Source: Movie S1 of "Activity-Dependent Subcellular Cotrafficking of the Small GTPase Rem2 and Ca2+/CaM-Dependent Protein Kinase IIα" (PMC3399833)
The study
The authors express fluorescently tagged Rem2, a small GTP-binding protein, in cultured rat hippocampal neurons and in HEK cells. They test whether neuronal activity affects where Rem2 is found in the cell, and whether Rem2 and CaMKII (a calcium/calmodulin-dependent kinase) influence each other's location.

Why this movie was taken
It follows both proteins live in the same neuron. Dissociated hippocampal neurons from newborn rats were cotransfected with GFP-Rem2 and mRuby-CaMKII and imaged by widefield epifluorescence (63x oil objective, 37°C). Left panel: Rem2 signal in grey (labelled Rem2-GFP). Middle: CaMKII signal in grey. Right: overlay, Rem2 green and CaMKII red. One frame every 5 s; the printed clock (min:s) runs from 00:00 to 06:55. Glutamate/glycine (100/10 µM) is applied from 120 s for 60 s, marked by yellow text at upper left; wash solution before and after. Scale bar 20 µm.

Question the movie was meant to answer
Does the distribution of each protein in the cell body and dendrites change over the recording, when and where, and how do the two compare?

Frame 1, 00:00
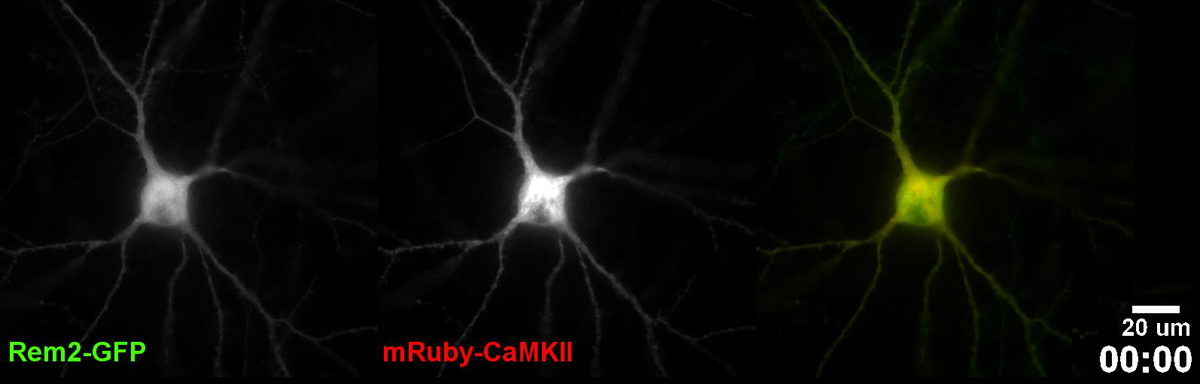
This is a single hippocampal neuron making two tagged signalling proteins. Its dendrites receive glutamatergic input, and NMDA receptors there admit calcium when glutamate and glycine bind and depolarisation relieves magnesium block. Calcium-loaded calmodulin then activates CaMKII, a large multi-subunit kinase that in other work moves from the cytosol to binding partners such as the NMDA receptor subunit GluN2B at synapses. Rem2, an RGK-family GTPase, is known to inhibit voltage-gated calcium channels and to affect synapse and dendrite development; it also binds calmodulin. The coming minute of glutamate/glycine tests whether strong receptor activation relocates either protein, and whether they move together.

The neuron is now at its unstimulated baseline, with both proteins spread through the soma and dendrites. Rem2 fills the dendritic shafts smoothly, without conspicuous clusters, and CaMKII follows the same branches, as expected if much of each pool is cytosolic. The soma's greater brightness largely reflects its thickness in widefield, not necessarily higher concentration. A dimmer area low in the soma is probably the nucleus; there the overlay shifts toward Rem2, suggesting that CaMKII, whose holoenzyme is too big to diffuse readily through nuclear pores, is excluded more strongly. Small protrusions along some dendrites may be spines, but overlap at this resolution does not show that the proteins bind each other.

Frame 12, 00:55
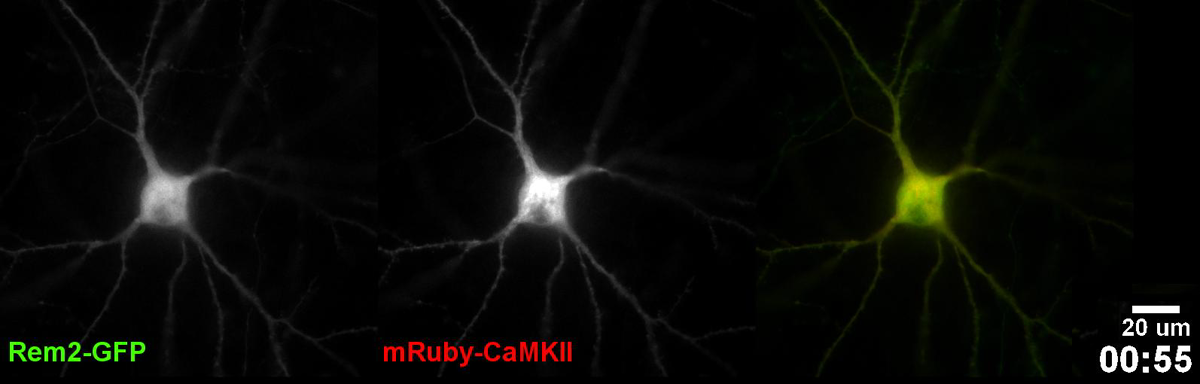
The neuron holds both proteins in a steady resting distribution through these 55 seconds of wash, before glutamate/glycine arrives. Rem2 still runs smoothly through the soma and dendritic shafts, and CaMKII still follows the same branches, with no lasting new clusters or depletion of either. Individual molecules are probably diffusing and exchanging all the time, but without a strong calcium rise, nothing shifts the balance toward new binding sites. Any spontaneous synaptic activity is too weak or local to redistribute either protein visibly here.

The nucleus becomes a clearer, rounded CaMKII-poor area midway and then blurs again as focus drifts, so this is not nuclear export. The sharper view does strengthen the earlier reading: CaMKII is largely kept out of the nucleus, while Rem2 is less excluded. Later clustering will need to persist beyond such focus changes to count as a response.

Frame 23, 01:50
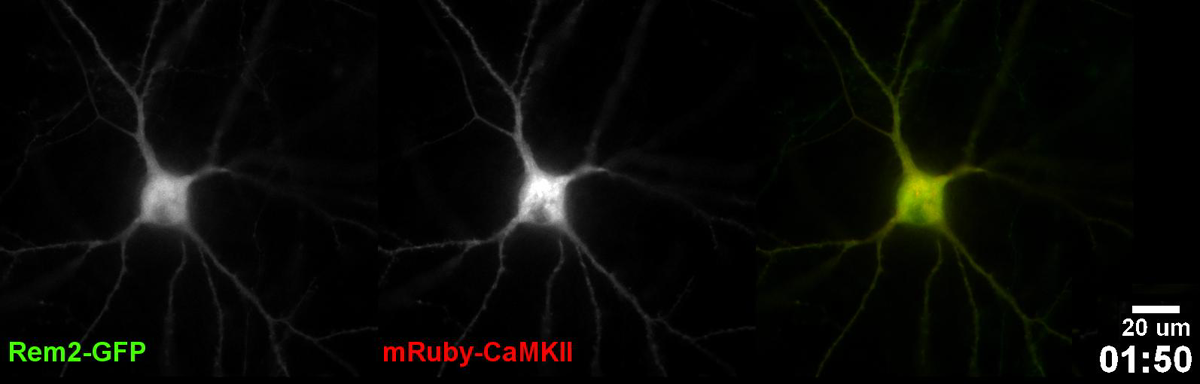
The neuron is still at rest ten seconds before glutamate/glycine arrives, and neither protein has moved to a new place. Rem2 remains smooth in the soma and dendritic shafts, CaMKII stays along the same branches and mostly out of the nucleus, and the small changes in nuclear contrast come and go with focus. Nearly two minutes of stability show that imaging and perfusion alone do not cluster either protein, so a lasting change after 02:00 could reasonably be tied to the stimulus.

The resting neuron does show one steady difference: some very thin processes crossing between the dendrites carry Rem2 signal with little detectable CaMKII. These may be axon branches, where a small, soluble Rem2 pool could spread more readily than the large CaMKII holoenzyme. Weaker detection of mRuby in such thin processes, or background signal from neighbouring cells, could also explain it.

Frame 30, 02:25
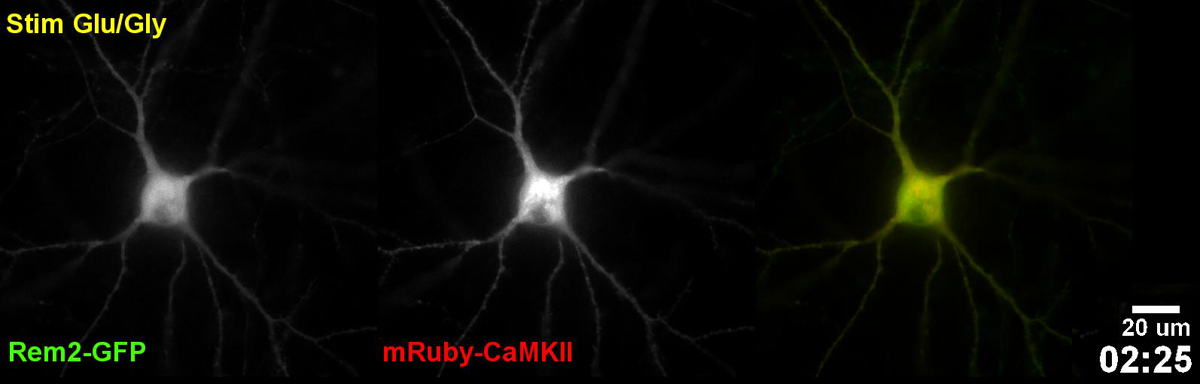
The neuron has had glutamate/glycine switched on for 25 seconds, and neither protein has visibly relocated, but its dendrites may be giving the first sign of a response. Rem2 still fills the soma and shafts smoothly, CaMKII still follows the same branches without new puncta, and the CaMKII-poor nucleus persists. Yet in this last frame Rem2 signal slips about 4 to 5% relative to CaMKII in several separate dendrites and only about 1% in the soma, against resting scatter near 1%. A thin axon-like process keeps its Rem2 signal, so a lamp change is unlikely.

Neither tag reports calcium, so receptor opening itself cannot be seen. Agonist must first wash in, then calcium must load calmodulin and activate CaMKII, and visible clustering also needs many holoenzymes to diffuse to binding sites and be held there. In cultured hippocampal neurons fixed after 100 µM glutamate, synaptic CaMKII clustering was absent at 1 minute, detectable after 2 and prominent at 3 (PMC11039796). Probably ion influx is just beginning, dendrites first because they carry most receptors and have little volume per membrane area. The unchanged pattern rules out only a large, immediate redistribution.

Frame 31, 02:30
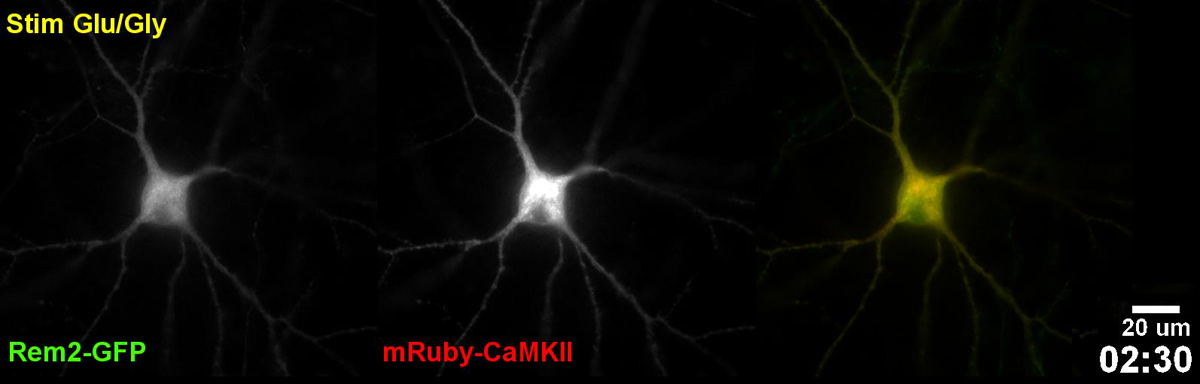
The neuron now responds clearly to glutamate/glycine, and two changes start together: Rem2 signal drops throughout soma and dendrites, and both proteins begin to cluster. In five seconds Rem2 signal falls about 13% in the soma and 12 to 16% in the shafts, while CaMKII signal rises a few percent, so the overlay shifts toward CaMKII. At the same time a fine grain appears in soma and proximal shafts. It is still faint, about 20% above resting texture for Rem2 in the soma and 10% for CaMKII, but the two textures match each other better than before, as expected if both proteins are entering the same sites. A small focus shift could add to the texture.

A drop this fast is unlikely to be degradation or export. The clearest CaMKII-poor axon-like process keeps its Rem2 signal, so the lamp is not the cause. Probably the cytosol is acidifying: glutamate acidifies cortical neurons, and in neuron-like PC12 cells the plasma-membrane calcium pump, which trades calcium for protons, causes the pH drop (PMC4094512). Acid quenches many GFP variants, whereas mRuby has a pKa of 4.4 (PMC2633614). Energy transfer from GFP to mRuby as the proteins come together could also dim Rem2. The CaMKII-poor nucleus dims just as much, which favours acid, although blur from cytoplasm above and below weakens that test.

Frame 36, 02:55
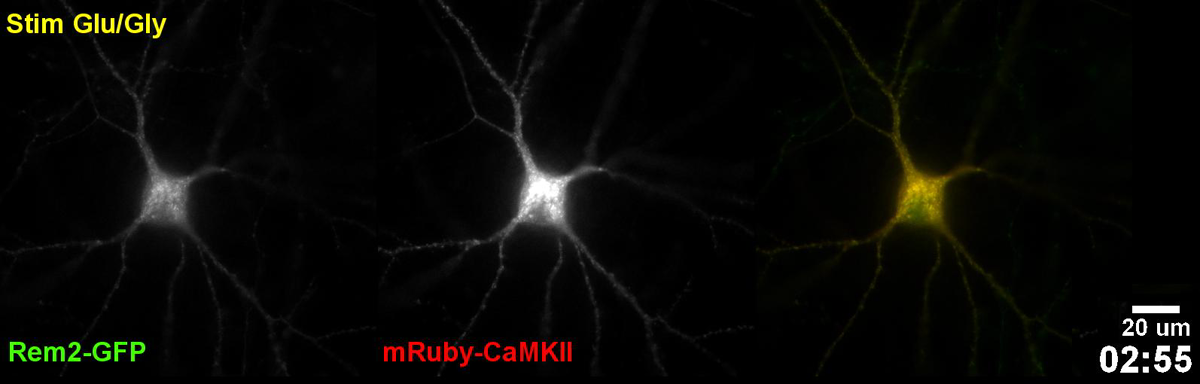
The neuron is gathering both proteins into clusters, building on the faint grain of 02:30. Rem2 is clearly grainy in the soma by 02:35 to 02:40 and the nearer dendritic shafts bead over the same seconds; by about 02:45 beads reach farther out along the upper and side dendrites. The grains seen at 02:30 stay in the same places and deepen, so focus drift does not explain them.

The two proteins start in the same five-second frame and build up equally in the shafts. In the soma Rem2 outpaces CaMKII: by 02:55 its texture is about twice its resting level, against one and a half times for CaMKII. A large soluble CaMKII pool could mask its clusters there, so this need not mean that Rem2 leads.

Probably calcium-loaded calmodulin has activated CaMKII, which then binds new partners or self-associates, a process favoured by acidity in other work. Clusters within soma and shafts, not only at spine-like protrusions, fit self-association or extrasynaptic binding better than purely synaptic capture. Rem2 may be carried along: its N-terminus is thought to dock in CaMKII's substrate-binding site, inhibiting the kinase without blocking calmodulin binding or autophosphorylation (PMC11244776). It could also cluster through calmodulin independently. Rem2's dimming has lasted and deepened, compatible with acid quenching.

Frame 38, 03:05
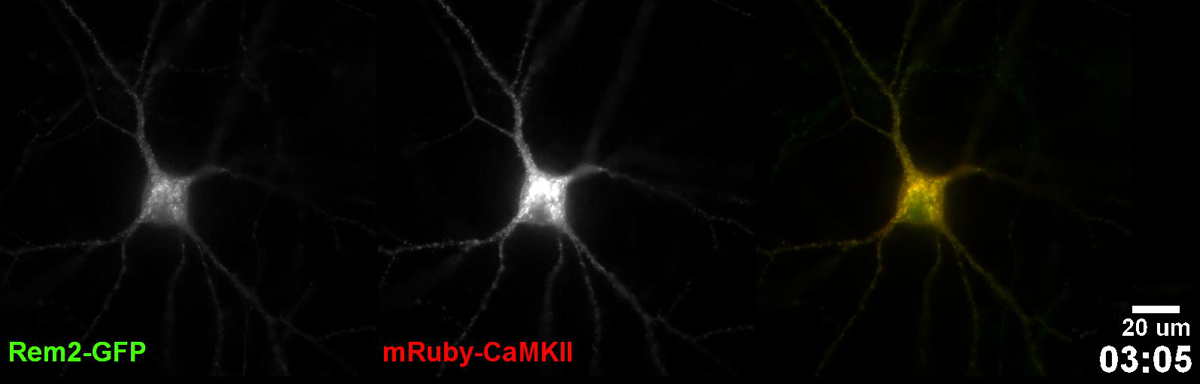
The neuron keeps both proteins clustered as glutamate/glycine gives way to wash, which has only just begun by 03:05. Rem2 grains in the soma stand out a little more sharply from the cytoplasm around them, and CaMKII remains speckled there and along the dendrites, with no dispersal yet. That is expected so early: agonist must clear and calcium be pumped out, and CaMKII that has autophosphorylated or bound partners can, in other work, outlast the calcium rise.

The nucleus adds a clue. Rem2 is still present there but looks smooth, while the surrounding cytoplasm is grainy. Rem2 therefore seems to cluster mainly where CaMKII is plentiful, which fits recruitment by CaMKII, though other cytoplasmic partners or membranes could do the same, and out-of-focus light could hide nuclear grains.

Rem2 stays dim relative to its resting level, as expected if the cytosol is still acidic. Whether brightness and smoothness recover together during wash will help separate quenching from true relocation.

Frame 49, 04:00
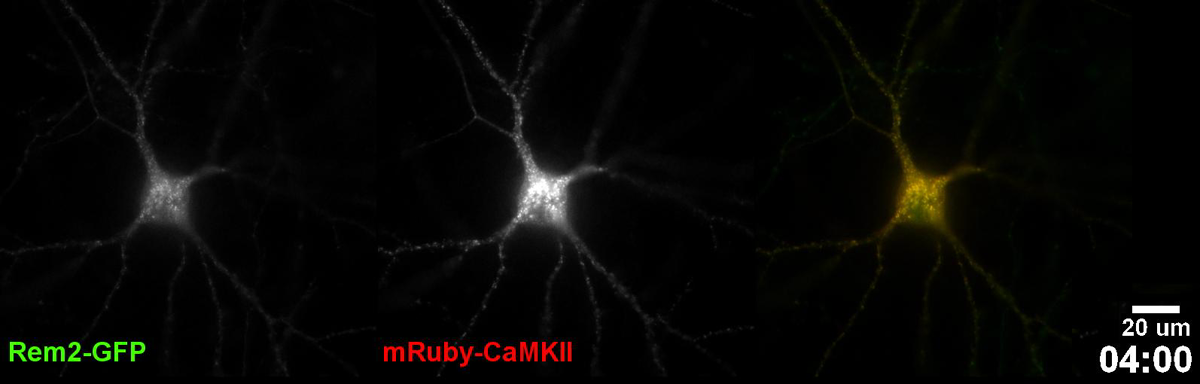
The neuron goes on clustering CaMKII through almost a minute of wash, while Rem2 clustering levels off, so removing agonist has not yet reversed the response. CaMKII gradually resolves into more distinct puncta in the soma and along the upper dendrite and its branches, with dimmer shaft between them, as if grains already present were still drawing in the soluble pool. Rem2 is beaded along the same stretches and its pattern matches CaMKII's closely, but in the soma its graininess stops climbing at about 03:20, and in the side dendrite it has already passed its peak while CaMKII there keeps sharpening.

Continued CaMKII clustering probably reflects slow clearance of agonist and calcium, together with autophosphorylated or partner-bound kinase that no longer needs a high calcium level. In other neurons, CaMKII self-association is also favoured by low pH and falling ATP, which can outlast the stimulus. Rem2's earlier plateau could mean that its sites are full, or that its attachment already depends on falling calcium. Both signals fade by 10 to 15% over this minute, probably through bleaching or focus, so Rem2's extra dimness relative to CaMKII has almost stopped growing, compatible with a cytosol still acid but no longer acidifying. The matched pattern fits Rem2 being held with CaMKII, but does not prove direct binding.

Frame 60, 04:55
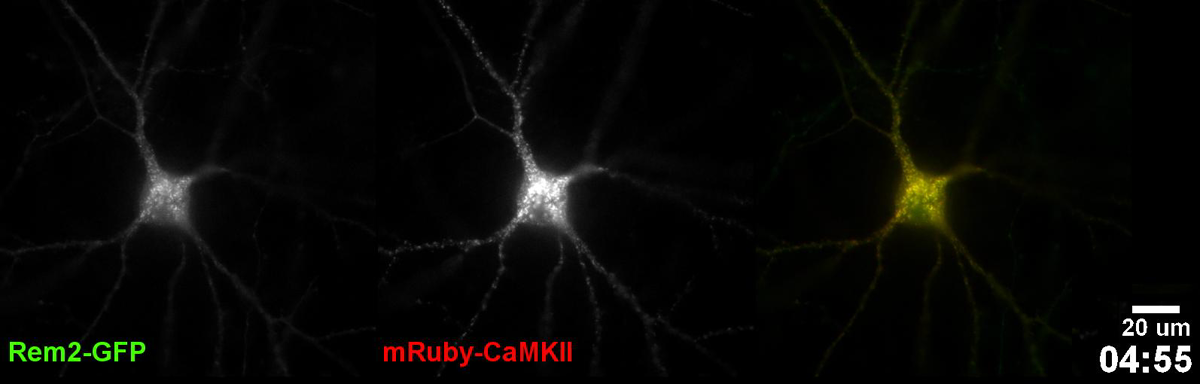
The neuron lets Rem2 leave its dendritic clusters while CaMKII stays clustered, so the two proteins part ways within two minutes of wash. Rem2 beads begin to fade at about 04:20 and are largely gone from the farther upper dendrite and side dendrite by 04:40 to 04:55; faint beads remain below the upper branch point and clear ones in the shaft next to the soma. CaMKII stays sharply punctate along the same stretches, so focus loss cannot explain the smoothing.

CaMKII is therefore not enough to hold Rem2 in place. Probably Rem2's attachment needs calcium-loaded calmodulin or an open, active CaMKII state that declines as calcium falls, earliest in thin distal branches that clear calcium fastest. The kinase itself would be retained by self-association, autophosphorylation or longer-lived partners.

Rem2 signal also begins a partial recovery in this minute, in dendrites and soma, with no matching loss of CaMKII signal. Bleaching cannot reverse like this, so acid quenching followed by proton extrusion remains the likeliest cause of the dimming, although release from mRuby-tagged CaMKII would relieve energy transfer too. In the soma the signal returns while the grains stay at full strength, so somatic clustering was not an effect of quenching.

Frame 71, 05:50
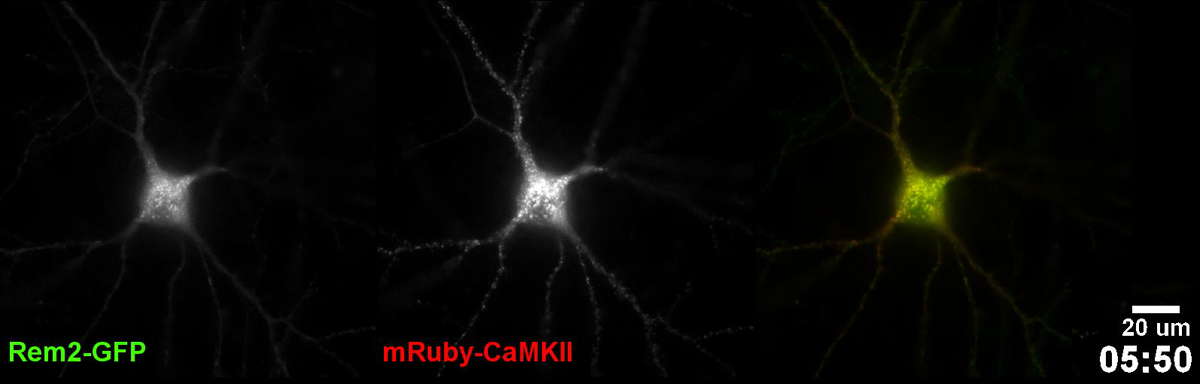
The neuron extends Rem2's release inward, toward the cell body, while CaMKII stays clustered. The farther dendrites are already smooth for Rem2; the shaft next to the soma loses most of its beads between about 05:05 and 05:30, and from about 05:20 the somatic grains start to soften too, though they remain obvious at 05:50. CaMKII keeps its puncta in all these places. A brief focus slip near 05:25 blurs both proteins, but CaMKII recovers its sharpness while Rem2 does not fully do so.

The order, thin distal branches first and soma last, fits a contact that lapses as calcium falls, because small compartments with much membrane for their volume should clear calcium soonest. A greater density of somatic binding sites could delay release as well.

Rem2 signal also diverges between compartments. Relative to CaMKII, the soma climbs from about 80% to 93% of its resting balance, whereas the dendrites slip back from roughly 75 to 80% to about 65 to 70%. The visible dendrites lose too little Rem2 to supply the somatic gain, so faster pH recovery in the soma is probably the main reason, with some inward diffusion of released Rem2 still possible.

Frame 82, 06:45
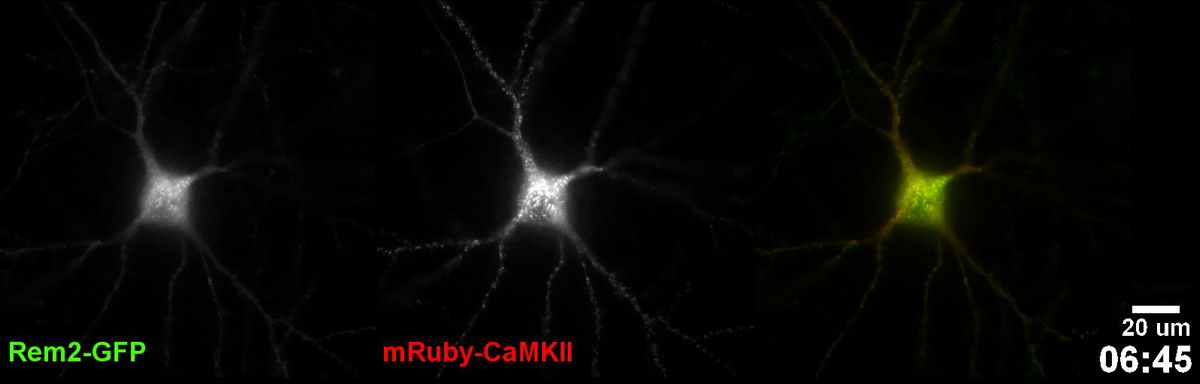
The neuron goes on releasing Rem2 from its somatic clusters, lagging the dendrites by about a minute or more, while CaMKII stays clustered in both. Rem2 graininess in the soma falls steadily through this minute to somewhat under half of its earlier rise, with grains still clear near the base of the side dendrite, and the shafts stay smooth. CaMKII is speckled in the soma and sharply punctate along the dendrites. It too looks a little softer between about 06:15 and 06:40, so slight defocus exaggerates the Rem2 change, but Rem2 falls further than CaMKII and release is real though incomplete.

Rem2's relocation therefore looks reversible: complete or nearly so in dendrites, still partial in the soma after almost four minutes of wash, whereas CaMKII's outlasts both. Probably Rem2 is held by a calcium/calmodulin-dependent contact that decays as calcium falls, more slowly in the soma because its larger volume per membrane area slows calcium clearance. The somatic balance between Rem2 and CaMKII signals returns almost to its resting value, as expected if somatic pH has recovered, while in the dendrites it stays near two thirds. Whether CaMKII eventually disperses lies beyond what has been recorded so far.

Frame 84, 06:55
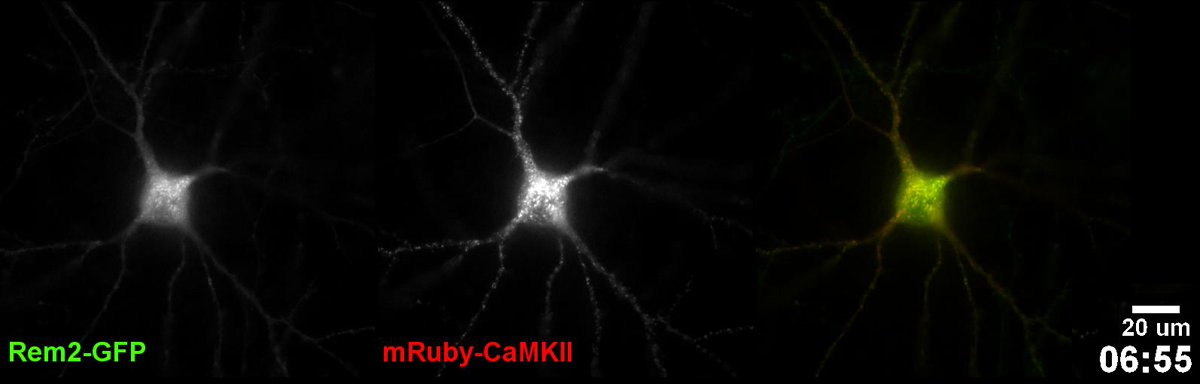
The neuron ends the recording with the two proteins still parted: CaMKII remains clustered in soma and dendrites, while Rem2 is nearly smooth in the shafts and only partly released in the soma. No new redistribution occurs in these ten seconds. A brief focus change at 06:50 sharpens the grains of both proteins in the soma but does not bring back clear Rem2 beads along the upper dendrite, so dendritic dispersal holds up and somatic dispersal is confirmed as incomplete.

Overall, both proteins began clustering in the same places about 30 seconds into glutamate/glycine. Rem2 started to leave about 80 seconds into wash, farther dendrites first, then the proximal shaft, then the soma, while CaMKII outlasted the recording. Probably CaMKII helps recruit Rem2 while calcium/calmodulin is high, then stays through self-association or durable partners after Rem2 lets go. One unperturbed neuron cannot show that dependence; blocking CaMKII or calmodulin binding would test it.

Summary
Glutamate/glycine opens NMDA receptors, and the calcium that enters loads calmodulin, which activates CaMKII. This neuron kept Rem2 and CaMKII smoothly spread through soma and dendrites until 02:25, with CaMKII largely excluded from the nucleus. Rem2 signal slipped 4 to 5% in the dendrites at 02:25, then fell 12 to 16% in soma and dendrites at 02:30, probably because calcium-driven acidification quenched GFP. Both proteins began to cluster in that same frame, in soma and nearer shafts, and beads reached farther dendrites by about 02:45. Rem2 clustering in the soma levelled off near 03:20, while CaMKII puncta went on sharpening until nearly 05:00, probably because autophosphorylated, self-associated or partner-bound CaMKII outlasts the calcium rise. From about 04:20 Rem2 left its clusters, first in the farther dendrites (largely smooth by 04:40 to 04:55), then in the shaft next to the soma (05:05 to 05:30), then partly in the soma. CaMKII stayed punctate everywhere to 06:55. Somatic Rem2 signal recovered almost fully relative to CaMKII, but dendritic signal did not. Probably Rem2 is held by a calcium/calmodulin-dependent contact, directly or through active CaMKII, that decays sooner than CaMKII's own attachments.

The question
Yes: both proteins redistribute in soma and dendrites, from smooth at 00:00 and 02:25 to clustered by 02:55–03:05. The first faint grains appear about 30 seconds after stimulus onset, in both proteins within one five-second frame, so the movie does not show which leads. They then differ. CaMKII puncta sharpen and persist (04:55, 06:55), whereas Rem2 becomes smooth in the farther dendrites by 04:55, in the proximal shaft by about 05:30, and keeps somewhat under half of its graininess in the soma at 06:55. The movie answers clearly that both move, when, and that Rem2 reverses first. It cannot say why: focus drift and Rem2 dimming blur the detail, overlap does not prove binding, and one unperturbed neuron cannot show dependence.

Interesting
First, Rem2 signal dims as clustering starts, while CaMKII signal does not and the clearest CaMKII-poor axon-like process keeps its Rem2 signal, so a lamp change is excluded. This could report cytosolic acidification; I am moderately confident, because the nucleus dims equally and mRuby is acid-resistant (pKa 4.4, PMC2633614), but energy transfer from GFP to mRuby within shared clusters is a rival. A pH sensor, GFP alone, or untagged CaMKII would separate them.

Second, Rem2 release travels inward: half gone by about 04:35 in farther dendrites, 05:10 in the proximal shaft and 06:15 in the soma, while CaMKII stays clustered. Calcium may clear faster in thin processes, or the soma may hold more binding sites. I am fairly sure of the order and less sure of the somatic times, given focus drift. Calcium imaging with confocal tracking and calmodulin-binding mutants of Rem2 would help.

Third, clusters form throughout soma and shafts, while nuclear Rem2 looks much smoother where CaMKII is scarce. This could mean extrasynaptic CaMKII self-association that recruits Rem2, which is known to inhibit CaMKII and is thought to dock at its substrate site (PMC11244776). I hold it tentatively, because widefield blur could hide nuclear grains. Confocal imaging with synaptic markers, CaMKII knockdown, and a CaMKII mutant unable to bind GluN2B or self-associate would test it.

